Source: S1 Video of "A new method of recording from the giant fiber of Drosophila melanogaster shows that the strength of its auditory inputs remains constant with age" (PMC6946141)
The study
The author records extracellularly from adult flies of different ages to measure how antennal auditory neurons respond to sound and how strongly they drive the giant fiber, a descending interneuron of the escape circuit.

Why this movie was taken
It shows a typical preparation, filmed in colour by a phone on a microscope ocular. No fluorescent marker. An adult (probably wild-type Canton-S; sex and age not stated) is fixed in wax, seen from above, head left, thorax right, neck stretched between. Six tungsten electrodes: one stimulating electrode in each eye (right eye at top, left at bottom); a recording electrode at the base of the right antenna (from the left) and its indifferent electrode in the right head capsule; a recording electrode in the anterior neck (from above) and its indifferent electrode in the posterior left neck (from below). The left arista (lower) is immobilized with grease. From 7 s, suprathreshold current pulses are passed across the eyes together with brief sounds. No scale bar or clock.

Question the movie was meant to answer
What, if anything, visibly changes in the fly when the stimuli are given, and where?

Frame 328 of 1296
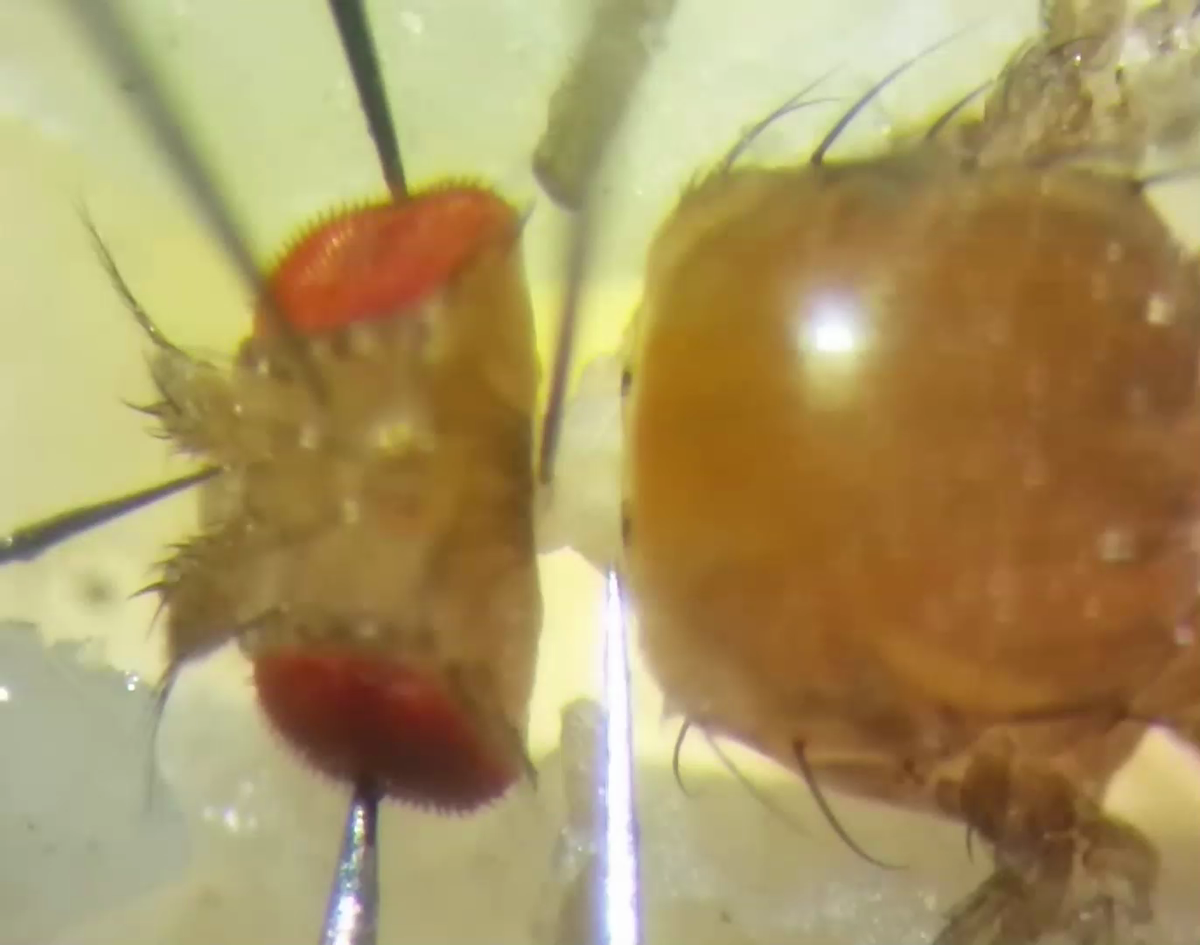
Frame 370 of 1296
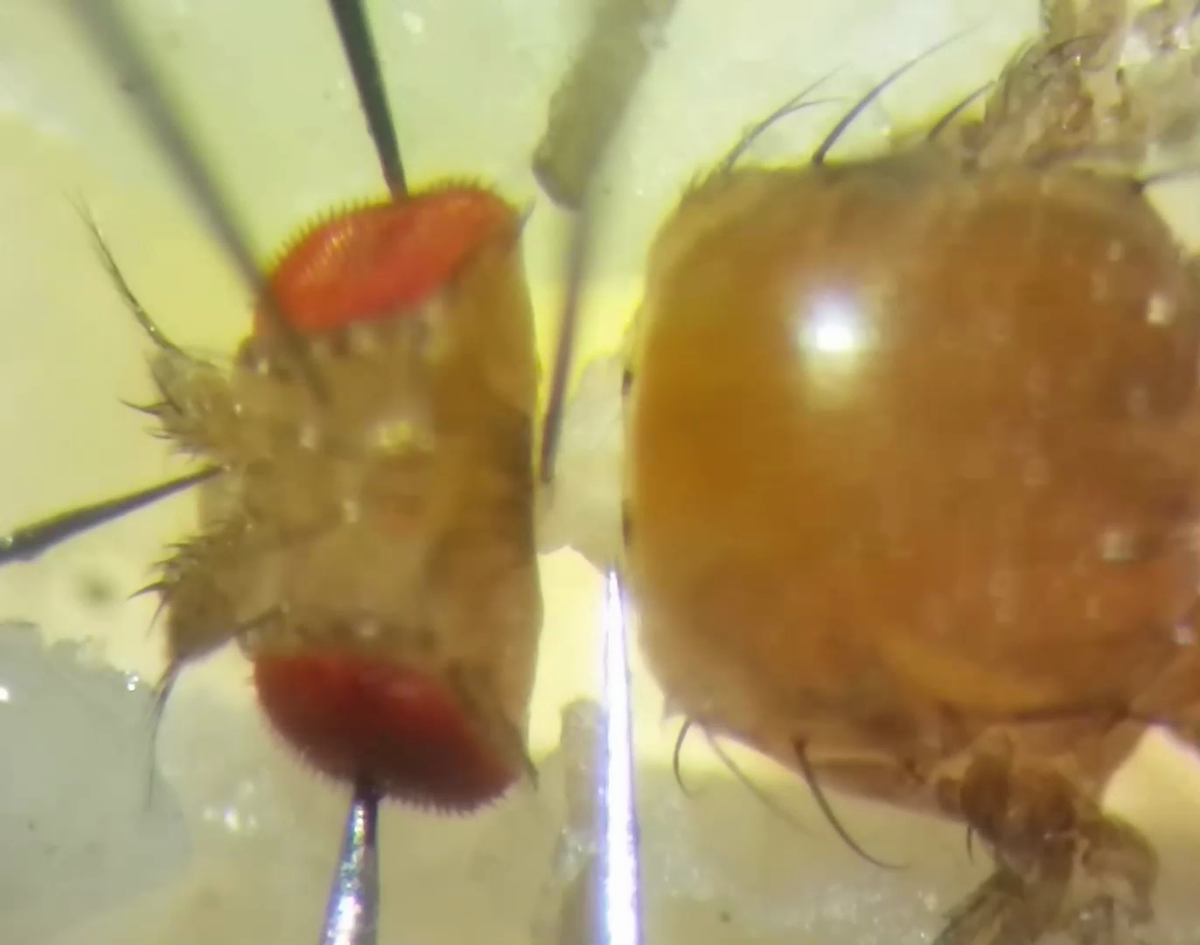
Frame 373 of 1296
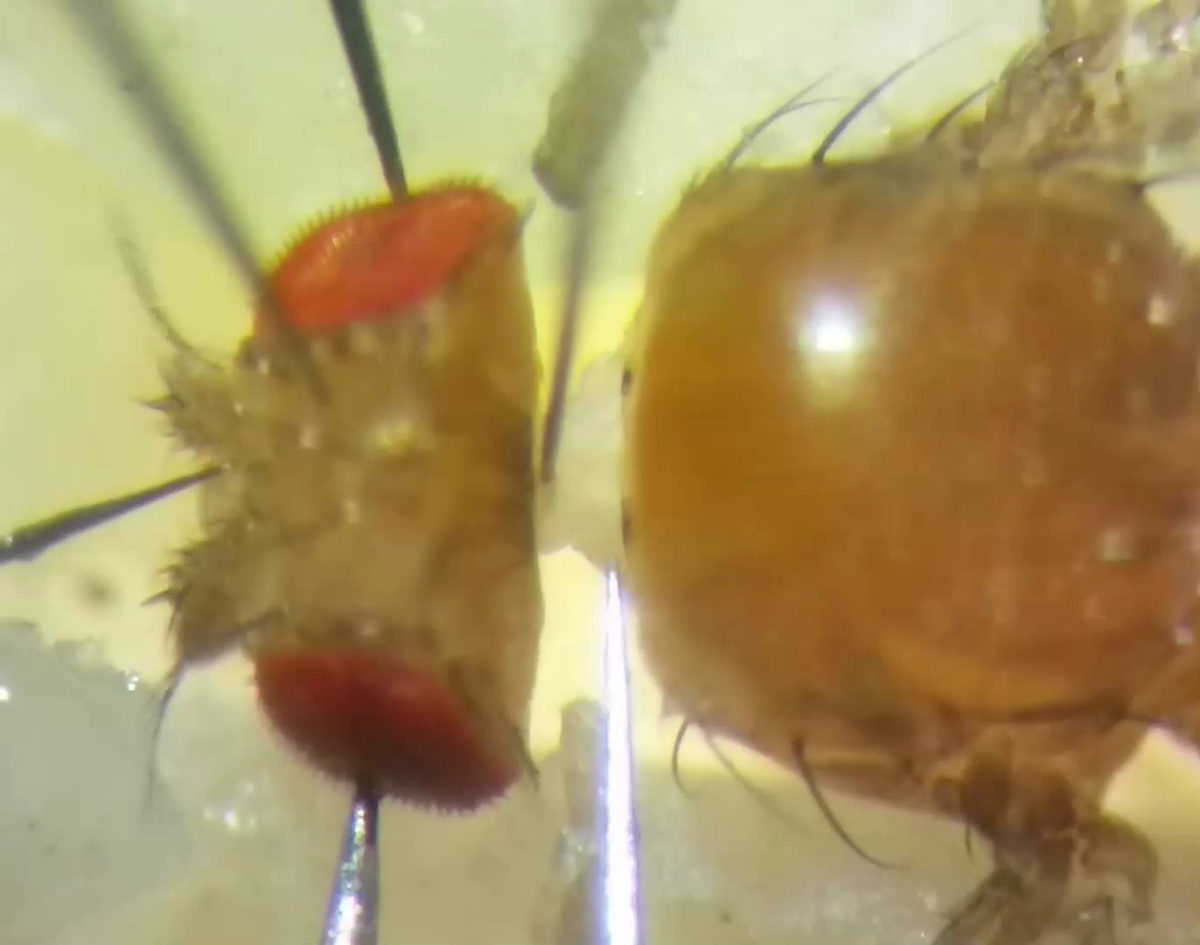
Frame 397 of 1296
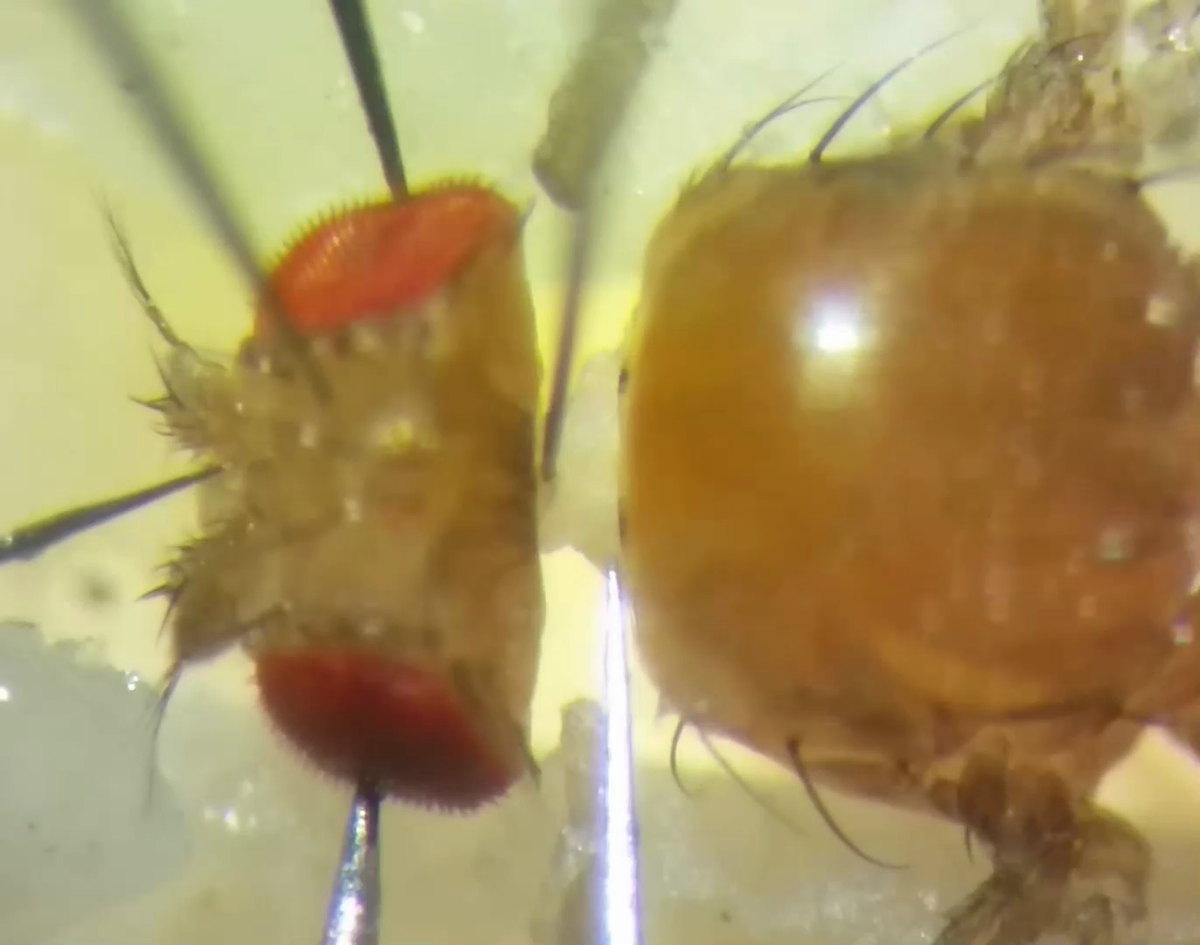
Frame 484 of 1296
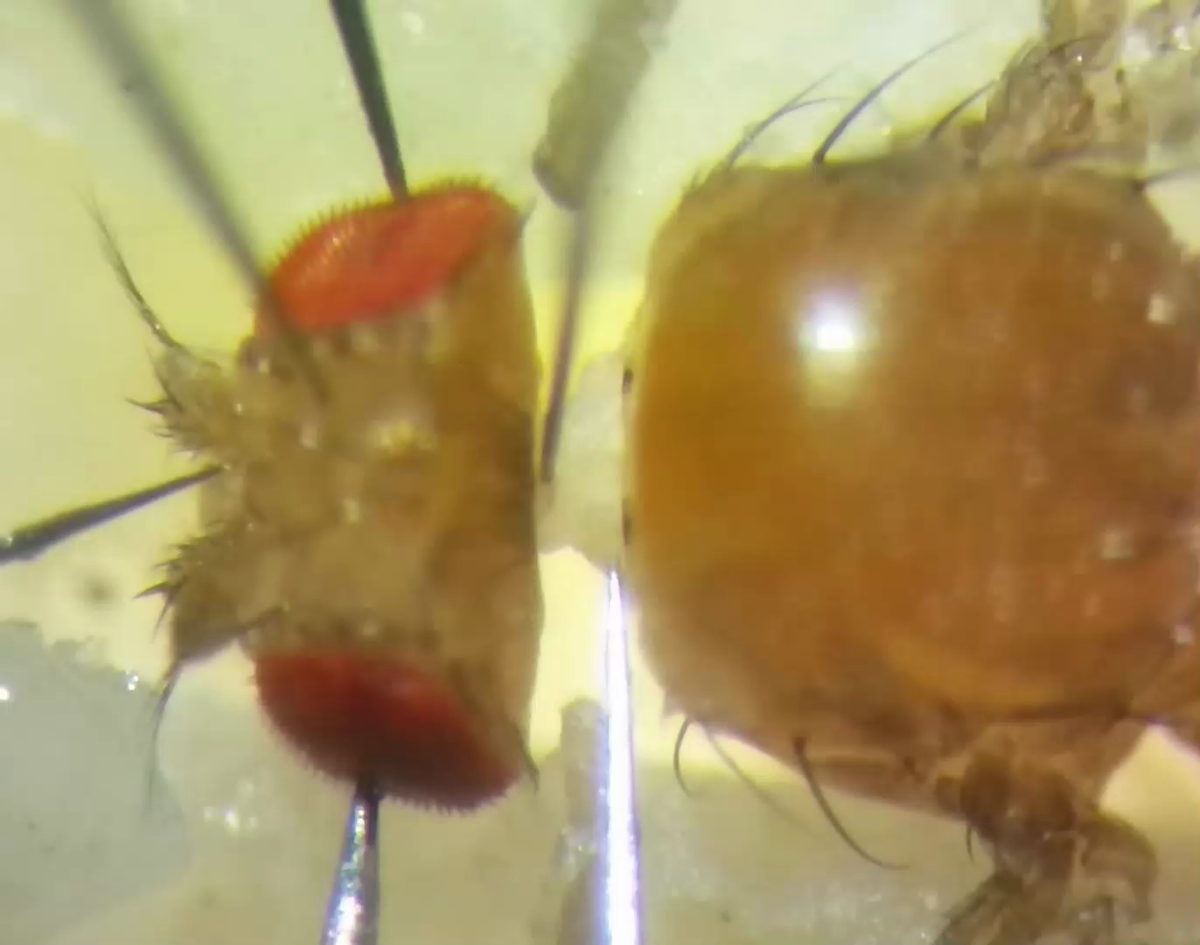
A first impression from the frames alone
Paced backward jerk of both antennae at nearly every stimulus time, without clear fading. Seen: 13 fast jerks at frames 229, 301, 373, 520, 592, 664, 739, 883, 958, 1030, 1102, 1174-1177 and 1249, each within about three frames and on both sides. Intervals are 72-75 frames or multiples of this, and the phase survives two beats (445, 811) with no backward jerk. The baseline has only one small, right-sided shift near frame 157. Established: the second segment is moved by muscles in the first, and sound normally rotates only the third. Inference: the eye current recruits antennal motor neurons or muscles, or antennal retraction is part of a descending startle or escape programme. The background describes auditory and giant fiber recordings, not an antennal motor response. The fly shows no obvious habituation over about 34 s (if 30 frames per second), which favours direct excitation but does not prove it.

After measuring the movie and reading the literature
Antennae twitch backwards with each stimulus; already reported
At 13 of 15 paced stimulus times both of this fly's antennae twitch backwards without clear fading, a movement the paper itself already describes and ties to firing of the giant fiber escape neuron.

The giant fiber is a large descending neuron that launches the fly's escape jump. Here current is passed across the eyes to make it fire, with a click of sound. The first reader saw both antennae jerk backwards at a regular pace and thought the paper might not describe it.

What could not be tested comes first. The movie has no stimulus marker, no trial with current or sound alone, no fly lacking the giant fiber, and no companion movie. It shows one fly, and it cannot by itself establish a cause.

The movement is real. After subtracting head motion, both second segments move backwards at 13 of 15 beats. Twelve of 13 right and 13 of 13 left jerks exceed the largest pre-stimulus movement. Later the fly also moves its antennae spontaneously: only 11 of 13 right and 6 of 13 left jerks exceed the largest of those movements. Timing settles it. On a 72.9-frame grid the mean bilateral jump is 3.1 pixels with 13 hits; moving the grid well away leaves 0.1-0.3 pixels and 0-2 hits. There is no clear fading (right 3.55 to 3.80 pixels, left 4.90 to 4.21). Head, leg base, eye electrode and neck electrodes jolt slightly at the beats, as a contracting jump muscle might cause; the antennal electrode does not, and the antennae move far more.

The reader's two silent beats are not silent: with the antennae already held back, both spring forward. Two events in an unsteady view, with similar unstimulated returns elsewhere, are only a lead.

The twitch is already published. The abstract, Results and this movie's legend report that the antennae twitch backwards with each giant fiber action potential, and the Results call this connection previously unreported. Figure 6 shows an antennal spike a few milliseconds after the giant fiber spike, in one trace without sound. Figures 1, 2, 3, 5, 7, S1 and the reviewer response add nothing on the twitch itself.

On mechanism, the latency argues against direct excitation of muscle, and the no-sound trace against sound as the necessary cause. A parallel brain pathway with a similar threshold remains open: antennal movement in the giant-fiber-poisoned flies is not reported, and the author leaves 'directly or indirectly' open. Absence of fading does not separate these (inference).

The nearest paper opened is the source; the joint-blocking study PMC12669834 covers the muscles and joint only. What remains new is measurement: a paced, bilateral twitch at 13 of 15 beats in one fly. The observation is confirmed, and its novelty is not.

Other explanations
(1) Eye current reaches antennal motor neurons by a parallel brain pathway, the giant fiber being only co-active. For: current crosses the head, pulses are always suprathreshold, no clear fading. Against: only timing, since the antennal spike follows the giant fiber spike (Fig 6B/C), which argues against direct muscle excitation but not against a parallel polysynaptic route. The decisive result, antennal movement in giant-fiber-poisoned flies (N = 3, Fig 5D), is not reported. About 0.3. (2) Sound moves the antenna. For: sound accompanies each pulse. Against: the second segment moves, and the text reports the twitch without sound. About 0.02. (3) Whole-body jolt or electrode movement. For: left eye electrode, neck electrodes, head, thorax and leg base show small beat-locked changes. Against: antennal change is about 3 times larger relative to its null, is mirror-symmetric after head subtraction, and the antennal electrode stays still. The jolt fits the reported jump-muscle contraction. About 0.02. (4) Compression pulsing. Against: directional, mirror-symmetric and confined mainly to the antennae. About 0.01.

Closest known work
PMC6946141 (source, opened): nearest; same movie, same twitch, same association with the giant fiber. Left as new: only the tracking numbers and the two forward-release beats. PMC12669834 (opened at keyword passages): Drosophila antennal joints; first-segment muscles move the second segment and such active movement is tracked; no giant fiber passage returned. PMC4833477 and PMC6097648 (opened by keyword): earlier giant fiber/auditory papers; no match for twitch or antennal movement. PMC4902562 (not opened, summary only): honeybee antennal positioning by airflow and optic flow; active movement but no escape-neuron twitch.

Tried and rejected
Failed runs: whole-frame differencing (memory), a registration option, a large template run that returned nothing. Linear shift tracking saturates for the fast arista, so template tracking replaced it. Arista pixel sizes not used. Rejected: clear fading; 'no response' at 445 and 811; the view that every jerk stands out alone (left: only 6 of 13 exceed the off-beat maximum); and my earlier statement that only the antennae carry the rhythm, since small beat-locked changes occur in head, leg base and several electrodes. Stimulus times are inferred from the pacing, not from a marker.

